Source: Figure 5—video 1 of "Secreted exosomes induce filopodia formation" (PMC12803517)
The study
The authors work on extracellular vesicles, filopodia and cell movement in cultured cancer cells and neurons. One protein they manipulate is endoglin, a TGF-β co-receptor.

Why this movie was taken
It is part of a 3D culture test of cells with different endoglin levels. Human HT1080 fibrosarcoma cells were formed into spheroids, embedded in type I collagen gel and filmed by phase contrast (10x objective); there is no fluorescent marker. Four panels, left to right as labelled: shScr (control shRNA), shEng (shRNA against endoglin), shEng+vector (knockdown plus empty vector), shEng+WT (knockdown plus shRNA-resistant wild-type endoglin). One spheroid is centred in each panel. The printed clock runs from 0h00m to 8h00m. The caption says one image every 30 min, but the file has about 89 distinct frames, so the true interval is unsure. Scale bar given as 100 mm, presumably 100 µm. The authors measured spheroid area at the start and after 8 h.

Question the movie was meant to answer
How do the spheroids and their cells behave in collagen over 8 h, and does this differ between the four conditions?

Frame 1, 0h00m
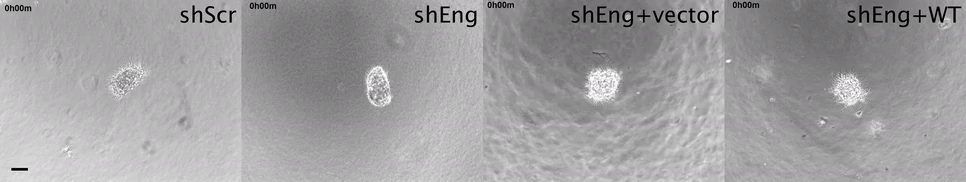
Each spheroid is a ball of HT1080 fibrosarcoma cells held together by cell-cell adhesion and by matrix they made themselves, now embedded in fibrillar type I collagen. HT1080 cells are known to be strongly invasive: outer cells extend filopodia and other protrusions, grip fibrils through integrins, pull with actomyosin and widen pores with MT1-MMP. A spheroid can therefore spread as rim cells crawl out, while cohesion and contractility hold it compact. Endoglin, a TGF-β co-receptor, could shift that balance through signalling, or through the vesicle and filopodia biology the authors study. The movie tests whether losing it changes outgrowth and whether wild-type protein restores it.

The cells are still gathered in compact masses, roughly 200 µm across by the presumed scale, but their edges already differ. Control cells give a frayed border with fine spikes, probably early protrusions or emerging cells, so engagement with collagen seems to have begun before the clock started. The shEng spheroid is an elongated, smooth body with a sharp phase-bright rim. The rescue is bristly like the control; the vector spheroid, expected to resemble shEng, has a rougher edge. With one spheroid per condition, differences in formation, embedding or focal depth could contribute. The control gel around the spheroid holds only sparse refractile material, perhaps stray cells or debris.

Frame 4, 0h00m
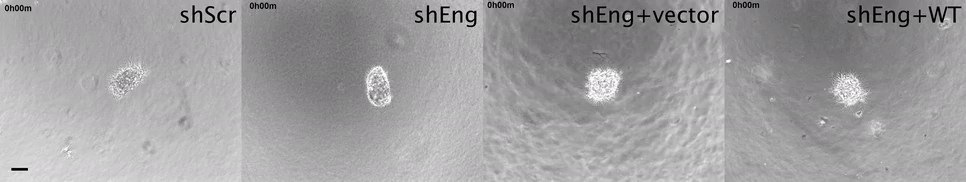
The spheroids have not visibly changed: all four hold the same outlines and the clock still reads 0h00m, so little or no biological time has probably passed. This stillness says nothing about motility or about the effect of endoglin, and it leaves these shapes as the baseline for judging outgrowth.

The control rim does narrow down what its spikes are. They point outward and reach some tens of micrometres by the presumed scale, longer than typical filopodia, which would also be too thin to resolve well here. They are more likely elongated leading cells or thick protrusions anchored in collagen, though diffraction at the edge may exaggerate them. The control cells extend them mainly from one end and the adjoining flank, with fewer on the opposite flank, so early engagement with the gel seems uneven, perhaps because of local fibre contact or focal depth. The shEng rim still shows no comparable spikes.

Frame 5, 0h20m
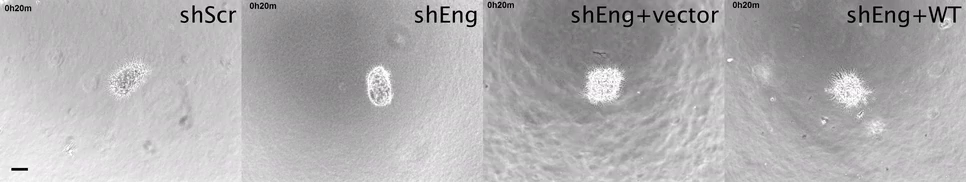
Over the first 20 minutes the rim cells seem to be starting to push into collagen, most clearly in the shEng+WT spheroid, whose bristles reach farther on both flanks and make its outline broader and more ragged. This speed fits cells extending actin-driven protrusions, or elongating while still attached to the mass; growth by division would be far too slow. No cell has visibly detached.

The shEng+vector spheroid has a slightly wider fringe and brighter interior, but its body has barely enlarged. A nearby fibre and speck stay in place, so its cells have not visibly dragged the gel there. Cell rounding or a small focus change could explain the brightening. Its fine, regular radial striping also suggests that the spikes I earlier favoured as leading cells may be partly optical.

The control changes little, and shEng keeps its smooth rim. It is too early to attribute these differences to endoglin.

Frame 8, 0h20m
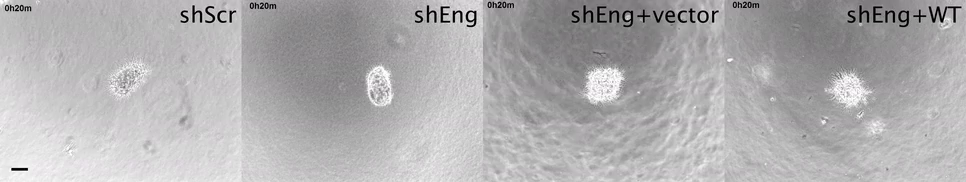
None of the four spheroids visibly changes: every rim holds the same outline, no cell leaves, and the clock stays at 0h20m. This is probably the same time point repeated, so the stillness does not mean the cells have paused. The clock has moved once, from 0h00m to 0h20m, which suggests the movie advances in steps of about 20 minutes. Protrusions that extend and retract within minutes would be missed, and only net changes of the rim can be followed.

The shEng+WT gel also holds a small, blurred, speckled cluster a short distance from the main spheroid. It was already there, so it is not an outgrowth seen in this movie. It is probably a separate aggregate or a fragment shed during embedding, and should not be counted as invasion unless cells later bridge the gap.

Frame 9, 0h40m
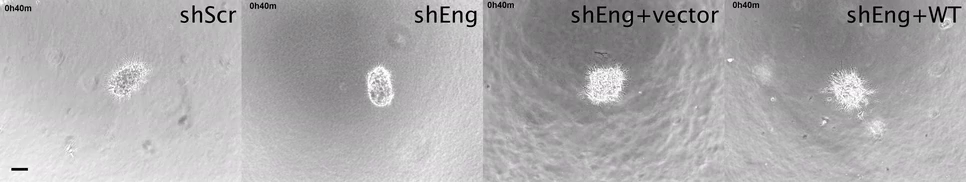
The spheroids keep engaging the collagen slowly, and the shEng+WT spheroid again changes most: its fringe becomes more uneven, with pointed strands on two flanks. Local extension like this fits a few cells finding good grip on fibrils better than swelling of the whole ball. On the flank away from the small cluster, a ring-shaped, cell-sized body now lies just outside the fringe where none was seen 20 minutes earlier. It may be a first cell released from the rim, though a cell entering focus would look the same. In the gap on the cluster's side, a small stray cell that was there from the start keeps elongating and forks toward the cluster, so part of what seems to reach across the gap is this cell, not outgrowth from the spheroid.

The shEng+vector spheroid barely expands. Its edge moves outward, but specks and folds across the nearby gel shift the same way by about 10 µm, so most of that displacement is drift of the field, not invasion or traction. The remaining gain is confined to the fine fringe and may reflect short protrusions or optics.

The control looks slightly more bristly. The shEng rim is a little less even but still compact, without long spikes. Lower endoglin therefore has not clearly changed outgrowth yet, especially as the two knockdown spheroids differ in shape and edge.

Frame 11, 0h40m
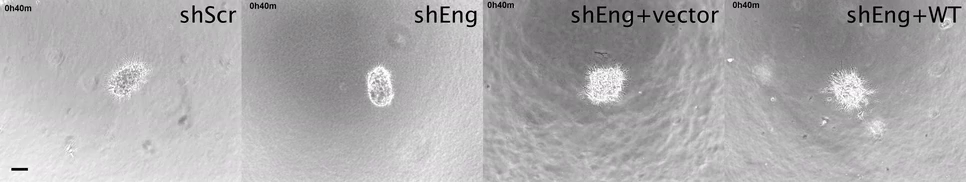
The spheroids show no biological change here: all four rims keep the same outline, no cell separates, and the clock stays at 0h40m. This again looks like one time point shown repeatedly, so the invading cells have not paused. Steps of 20 minutes over 8 hours would give about 25 time points, which fits roughly 89 frames if each is held for three or four. Outgrowth should therefore be judged only when the clock advances.

The held view does show how different the starting states are. The control and shEng spheroids have a mottled interior in which cell-sized texture shows, whereas the vector and rescue spheroids are almost uniformly bright, probably because of cell packing, thickness or focal depth. Because this difference separates the two knockdown spheroids from each other, it does not follow endoglin level, and each spheroid is best compared with its own starting outline.

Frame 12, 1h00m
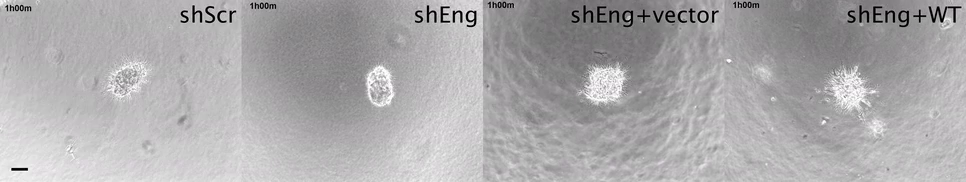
The shEng+WT cells are moving furthest into the collagen. Their fringe has resolved into separate, tapered strands radiating from the body, several of them longer than 20 minutes earlier, and one elongated cell on the cluster's side now points well into the gel. Uneven lengthening of individual strands supports real protrusion, probably cells elongating along fibrils they grip while their rears stay in the mass, and weakens the optical explanation for this spheroid. On the opposite flank, the ring-shaped body outside the fringe becomes oval, points a fine process away from the spheroid and stands about 10 µm farther out relative to a fixed speck, as a live cell moving off alone would. The stray cell in the gap now reaches the edge of the small cluster, but a link between the two masses is not certain. The core has not obviously shrunk.

The control rim gains at most slightly, and the vector spheroid only a few short points on one flank. The shEng rim is marginally more uneven but still compact. Specks in the control gel some distance from the spheroid stay in place, so its cells are not visibly pulling the matrix there, and the refractile bodies show no sign of migrating. The rescue's lead suits a role for endoglin in outgrowth, but the control does not yet match it.

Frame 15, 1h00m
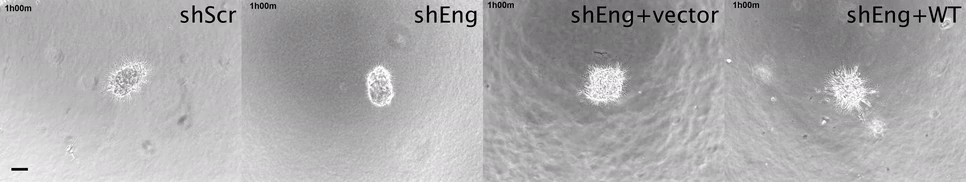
The spheroids show no biological change here: the clock stays at 1h00m, every rim and strand keeps its outline, and no cell advances or retracts. This is again probably one time point held, so it gives no evidence of a pause in invasion.

The held view adds two cautions about the shEng+WT gel. A hazy, ringed body several hundred micrometres from the spheroid, on the side away from the small neighbouring cluster, is probably another aggregate lying above or below the focal plane. Cells can invade the collagen in all directions, so strands growing toward or away from the objective would also blur, and the visible fringe may understate outgrowth in any condition. Closer in, the refractile bodies just off the flank on that same side are of two kinds. The larger, oval one, with its fine process pointing away from the spheroid, is best read as a single cell moving off. The smaller specks beside it could be tips of strands whose thin shafts are not resolved, cell fragments or debris; only movement would separate these.

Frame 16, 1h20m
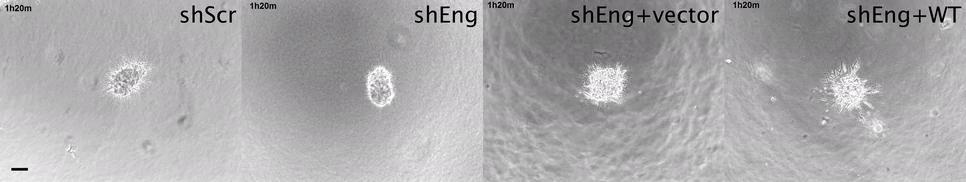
The shEng+WT cells now make a clear step outward, while the other spheroids change little. One strand at the pole away from the small cluster lengthens by about 50 µm, and a bright cell-sized body appears among its neighbours, as expected when a cell body follows its protrusion out. On the flank, the oval cell outside the fringe moves about another 20 µm into the gel while a fixed speck just ahead of it stays put, so this is migration by a single cell, not drift. The main body is still intact, with no certain bridge to the cluster.

The control fringe looks slightly longer and more frayed. The vector fringe gains little, and the shEng rim is only marginally fuzzier and stays compact. These cells are probably still building adhesions and opening paths through the fibrils while their rears remain tied to the mass.

In the control gel, the refractile body well away from the spheroid alters its outline: its short arm becomes thicker and more irregular, while its base and a nearby speck stay put. That makes a stray live cell or small group, reshaping protrusions without migrating, somewhat likelier than debris, although a slight focus change could contribute. Endoglin's effect remains unresolved.

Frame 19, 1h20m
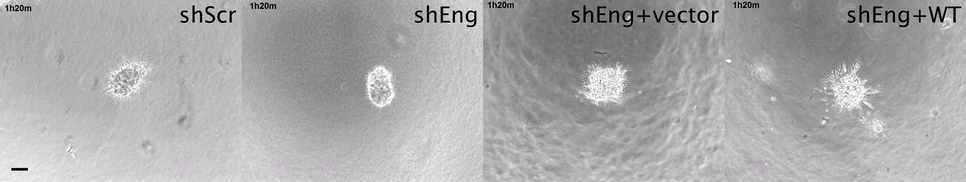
The spheroids show no biological change here: the clock stays at 1h20m, and every rim, strand and stray body keeps its outline. This is probably the same time point held again, so it is not evidence that invasion has paused.

The held view does refine the reading of the shEng+WT gel. On the flank facing the hazy aggregate, the fringe is partly made of fine, evenly spaced stripes, which could be diffraction from a thick rim or closely packed strands, so the long tapered strands elsewhere are better evidence of protrusion. Just outside this flank, the oval body that has moved away from the rim since 1h00m is a live single cell with a pointed front. The small round specks around it have no clear shafts back to the mass and may be strand tips, cell fragments or debris. A similar rounded body lies much farther out with no visible protrusions and has not moved, so it is probably a stray cell not yet spread in collagen, or debris.

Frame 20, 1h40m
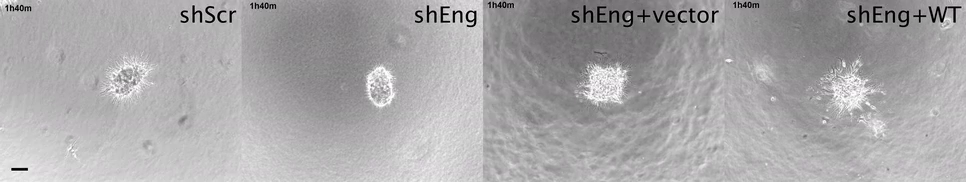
Single-cell invasion is starting in the shEng+WT gel. The oval cell off the flank moves another 30 µm or so, nearing a fixed speck in the gel. At the pole away from the small cluster a bright cell body now stands at the end of thin strands, about 20 µm farther out than before, and on the cluster's side one elongated body becomes two in line, which could be two cells travelling in file, a cell constricting or a division. The small neighbouring cluster loses its compact, rounded form and becomes broader and more ragged, as expected if its cells are loosening and pushing protrusions into the fibrils. The hazy aggregate on the opposite side also looks sharper, so a focus shift could account for part of this. The stray cell in the gap now adjoins the cluster, but a bridge to the main spheroid is not certain.

The control fringe becomes longer and more evenly radial around a still-mottled core, and one strand ending in a bright point reaches beyond it. The vector fringe gains little, and shEng has only a finely fuzzy rim.

In the control gel, the stray body splays its short arm into finer branches while its position barely changes. This second reshaping favours a live cell or small group testing the matrix with protrusions over debris. The control is beginning to follow the rescue, but endoglin dependence remains tentative with one spheroid per condition.

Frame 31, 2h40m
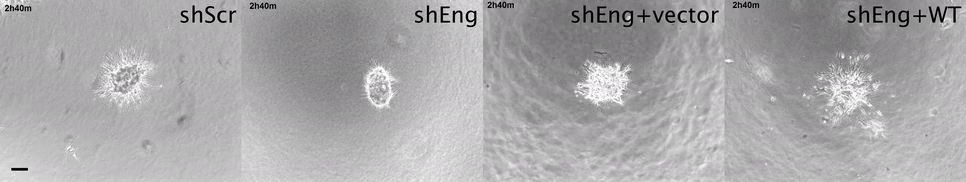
Invasion is now under way in three of the four spheroids, with rim cells lengthening into collagen faster than cohesion can hold them back. The control cells gain steadily, building a longer, nearly all-round fringe of thin radial strands while their mottled core persists, so this is outgrowth from the edge, not swelling. One bright-tipped strand on the flank away from the stray group extends some 50 µm in the hour. The shEng+WT cells go further and leave one by one: the oval cell off the flank covers about 60 µm, passing a fixed speck in the gel by 2h20m, and several elongated bodies now lie beyond the fringe at the pole away from the small cluster. Thin trailing links to some of these are still visible or could be unresolved.

The vector spheroid's body barely enlarges, but its cells form distinct tapered strands at the corners and along one flank, while a nearby speck stays put. These strands are real protrusions, so my optical reading of its fringe was too cautious. The shEng rim adds only a few short spikes.

Outgrowth is therefore weakest in shEng, but the two knockdown spheroids still differ. Reduced endoglin may delay invasion without preventing cells from protruding.

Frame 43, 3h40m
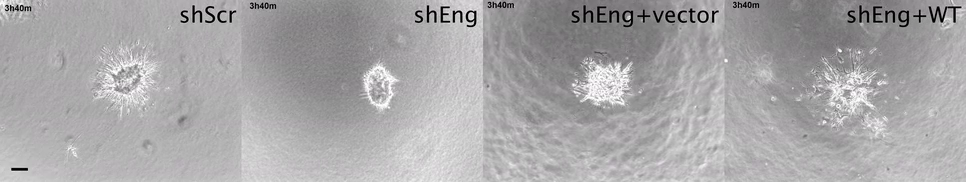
The rim cells keep moving outward, and in the shEng+WT spheroid the mass itself is now loosening. Its once uniformly bright core breaks into mottled patches with radial strands and separate cell-sized bodies around it, as expected when cells leave faster than cohesion holds them, and the single cell off the flank travels steadily at about 70 µm per hour. The hazy aggregate fades again, so focus may contribute to the change in the core. The small cluster now nearly adjoins the fringe, but a cell bridge is still uncertain.

The control fringe lengthens gradually around its persistent core. On one flank, rounded, cell-sized bodies emerge among the strands by about 3h20m; they are probably cell bodies following their protrusions out, though cells rounding up cannot be excluded. Nearby specks stay put, so this is not drift. The stray group keeps its long thin arms, while the lobe on its short arm draws together into a smooth oval cell by 3h40m.

The shEng cells now put out fine spikes on one flank and a pointed projection on the other, but the body stays compact. The vector spheroid gains little. Knockdown cells can thus still protrude; what lags is cells moving out of the mass, though one spheroid per condition keeps this tentative.

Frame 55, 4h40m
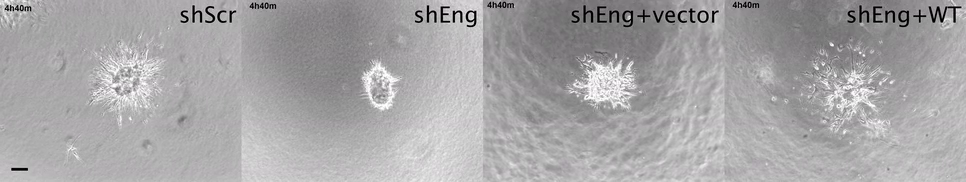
The shEng+WT cells keep dispersing as individuals. More teardrop-shaped and rounded bodies lie beyond the strands, mostly on the side away from the small cluster, with clear gel between them, and the core is opening into radial files. This suggests that leading cells are releasing their rear attachments and others are following, though fine links could remain unresolved. Not every body is a migrant: two small, round, very bright ones appear side by side by 4h20m and barely move, and may be daughter cells or dying fragments.

The control cells now begin to leave too. At the upper fringe, an oval body that was a strand tip at 3h40m has clear gel behind it by 4h00m and moves about 30 µm outward in the hour, led by a pointed front. On the flank facing the stray group the rim advances stepwise: rounded cell bodies move outward by 4h20m, then a tapered cell points into the gel by 4h40m. This supports cell bodies following protrusions out. The stray group stays anchored while its oval cell elongates into a spindle.

The vector cells lengthen a few strands, but few if any leave. The shEng cells keep short spikes around a compact body. Both knockdowns still lag mainly in dispersal.

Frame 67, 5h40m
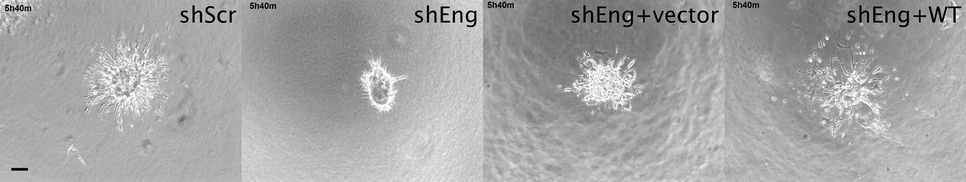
The control spheroid keeps shedding single cells, and its cells move outward stepwise. The free teardrop-shaped cell glides some 40 µm into the collagen by the presumed scale, while a rounded body near it stays put, so this is migration, not drift. Beside its track, a long thin process thickens by 5h00m; cell bodies then line up behind it, and its tip splays by 5h40m. Followers are probably using the leader's path. On the opposite flank, the tapered cell shortens to a compact oval set off from the fringe, as expected when a cell retracts its rear, though rounding would look similar. The stray group also loses a member: its spindle moves about 35 µm away while the rest stays anchored. The core's dark patches shrink, perhaps as cells leave or focus shifts.

The shEng+WT cells continue to scatter, but with smaller gains than before. The vector cells start to come free: by 5h40m oval and tapered bodies stand off opposite flanks with gel behind them, though fine tethers could be missed. The shEng cells lengthen one side projection, which forks, and long straight strands from one pole, around a still compact body. Protrusion again outpaces exit there.

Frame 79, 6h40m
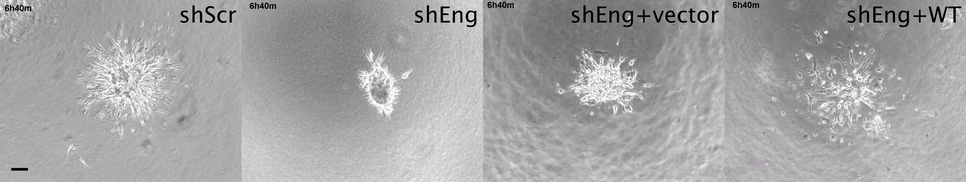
The shEng cells now move their bodies out along the protrusions they laid down. The side projection lengthens only slightly until 6h20m, then by 6h40m a teardrop-shaped cell body lies well off the rim, still joined to it by a thin tail. A leader has probably gripped collagen for hours and carried its body forward without yet releasing its rear. At one pole, bright cell bodies have travelled out to the bases of the long strands and almost stand clear, and at the other pole a frayed multicellular lobe grows. The core stays compact, so reduced endoglin seems to delay exit without abolishing it.

The vector cells scatter further: several tapered bodies stand off the rim around a dense core, making last hour's escapes more convincing.

The control cells advance on nearly every side, their strands separating into radial files. The earlier teardrop-shaped cell creeps outward again, some 25 µm by the presumed scale, and the tip of the long process beside it becomes a separate body with gel behind it by 6h40m. The core's dark patches rearrange and persist, so their earlier shrinkage was not steady emptying.

The shEng+WT core opens further into separate cells. Its small cluster looks more compact again, perhaps through focus, with no certain bridge. Control and rescue still lead.

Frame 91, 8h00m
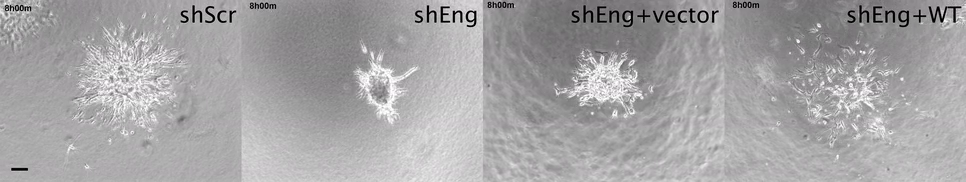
The cells finish the movie still invading, by both single-cell release and strand growth. On the control flank facing the field corner, a spindle-shaped cell pokes out by 7h00m, edges outward, and by 7h40m stands as a small irregular body with clear gel behind it, as expected when a cell releases its rear, though a fine tether could be missed. At that corner a second, partly cropped aggregate, presumably also control, pushes its own cells into the gel, so outgrowth is not unique to the centred spheroid. The cell that left the stray group shortens to an oval and ends about 125 µm from its former neighbours.

Knockdown does not prevent exit. At one pole of the shEng spheroid a teardrop-shaped cell has clear gel behind it by 7h00m and moves about 45 µm farther by 8h00m. A second body beside it has a less certain origin, because a small bright speck had earlier moved in from the gel there. The side cell instead stays linked: by 7h40m a continuous strand fills the space behind it, perhaps with followers in its path. The frayed lobe at the opposite pole also grows. The vector cells lengthen and scatter modestly around a dense core, while shEng+WT cells disperse into elongated individuals.

Relative to their own starting outlines, the control has spread about tenfold in area and the rescue four- to fivefold, against two- to threefold for both knockdowns. Endoglin thus probably promotes dispersal more than protrusion, but single centred spheroids leave this tentative.

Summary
HT1080 cells in a spheroid are held together by adhesion and their own matrix. To spread, rim cells must grip collagen, extend protrusions, pull their bodies forward and release their rears. In other work, HT1080 invasion of collagen needs the collagenase MT1-MMP (PMC1762019).

At 0h00m all four masses were compact, and the control and shEng+WT rims were already bristly. The shEng+WT cells led: by 0h40m to 1h20m they had the longest strands and one cell was already moving off alone, and by 2h40m several bodies lay beyond the fringe. By 3h40m the control had an almost all-round radial fringe, the shEng+WT mass was loosening, and shEng cells made only short spikes. Single control cells came free from about 4h00m, vector cells from about 5h40m, and at least one shEng cell by 7h00m.

At 8h00m the control spanned roughly 700 µm by the presumed scale, up from about 200-300 µm. The rescue reached about as far but was sparser, the vector spheroid was a dense core with scattered cells, and shEng was a compact core with strands, a frayed lobe and one or two separate cells. This speed and pattern fit migration, not division.

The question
The movie answers this partly. It clearly shows all four spheroids sending protrusions and cells into collagen over 8 h, and outgrowth differing between them. Relative to its own starting outline, the control's area grew about tenfold and the rescue's four- to fivefold, while both knockdowns grew only two- to threefold; 8h00m against 0h00m shows this best. The rescue value is approximate, because its outline merges with the neighbouring cluster and misses escaped cells. The order fits endoglin promoting invasion, with wild-type protein restoring much of it. Knockdown cells still protrude and eventually leave, so they mainly lag in advancing and dispersing.

The movie cannot establish the true size of the effect. It centres one spheroid per condition, and starting shapes, focus and gel texture differ. The two knockdowns also look different, the vector cells starting earlier and scattering more than shEng. Endoglin's effect on invasion in other tumours depends on context, suppressing malignancy in some carcinoma models (PMC5763795) and supporting motility in a renal carcinoma line (PMC6444238). The mechanism, including any role of vesicles, is not visible.

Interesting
1. Rescue cells scatter as individuals from the first hours, whereas control cells mostly advance in dense radial files (8h00m). Re-expressed endoglin may exceed normal levels and weaken cohesion, or the rescue spheroid may simply have been looser. The difference is fairly clear; its cause is a guess. Titrating endoglin, measuring its level and tracking cells with labelled nuclei and membranes in many spheroids would test it.

2. The shEng spheroid starts smooth-edged and later invades through a few sites: a side strand, one pole that releases a cell, and a lobe at the other pole. Invasion may be limited by starting it, with followers using the first paths. I am moderately sure of the pattern, but not of its cause. Mixing labelled control and knockdown cells would show whether endoglin matters in leaders or followers.

3. Free cells move at very different speeds. One rescue cell kept about 70 µm per hour between 1h00m and 4h20m, a free control cell about 30 µm per hour, and in the stray control group one cell crept away while its neighbours stayed anchored for 8 h. Endoglin level, local gel pores or contact with neighbours might set this. My confidence is low, with single cells tracked. Tracking many isolated cells at each endoglin level, while imaging collagen fibres, would test it.

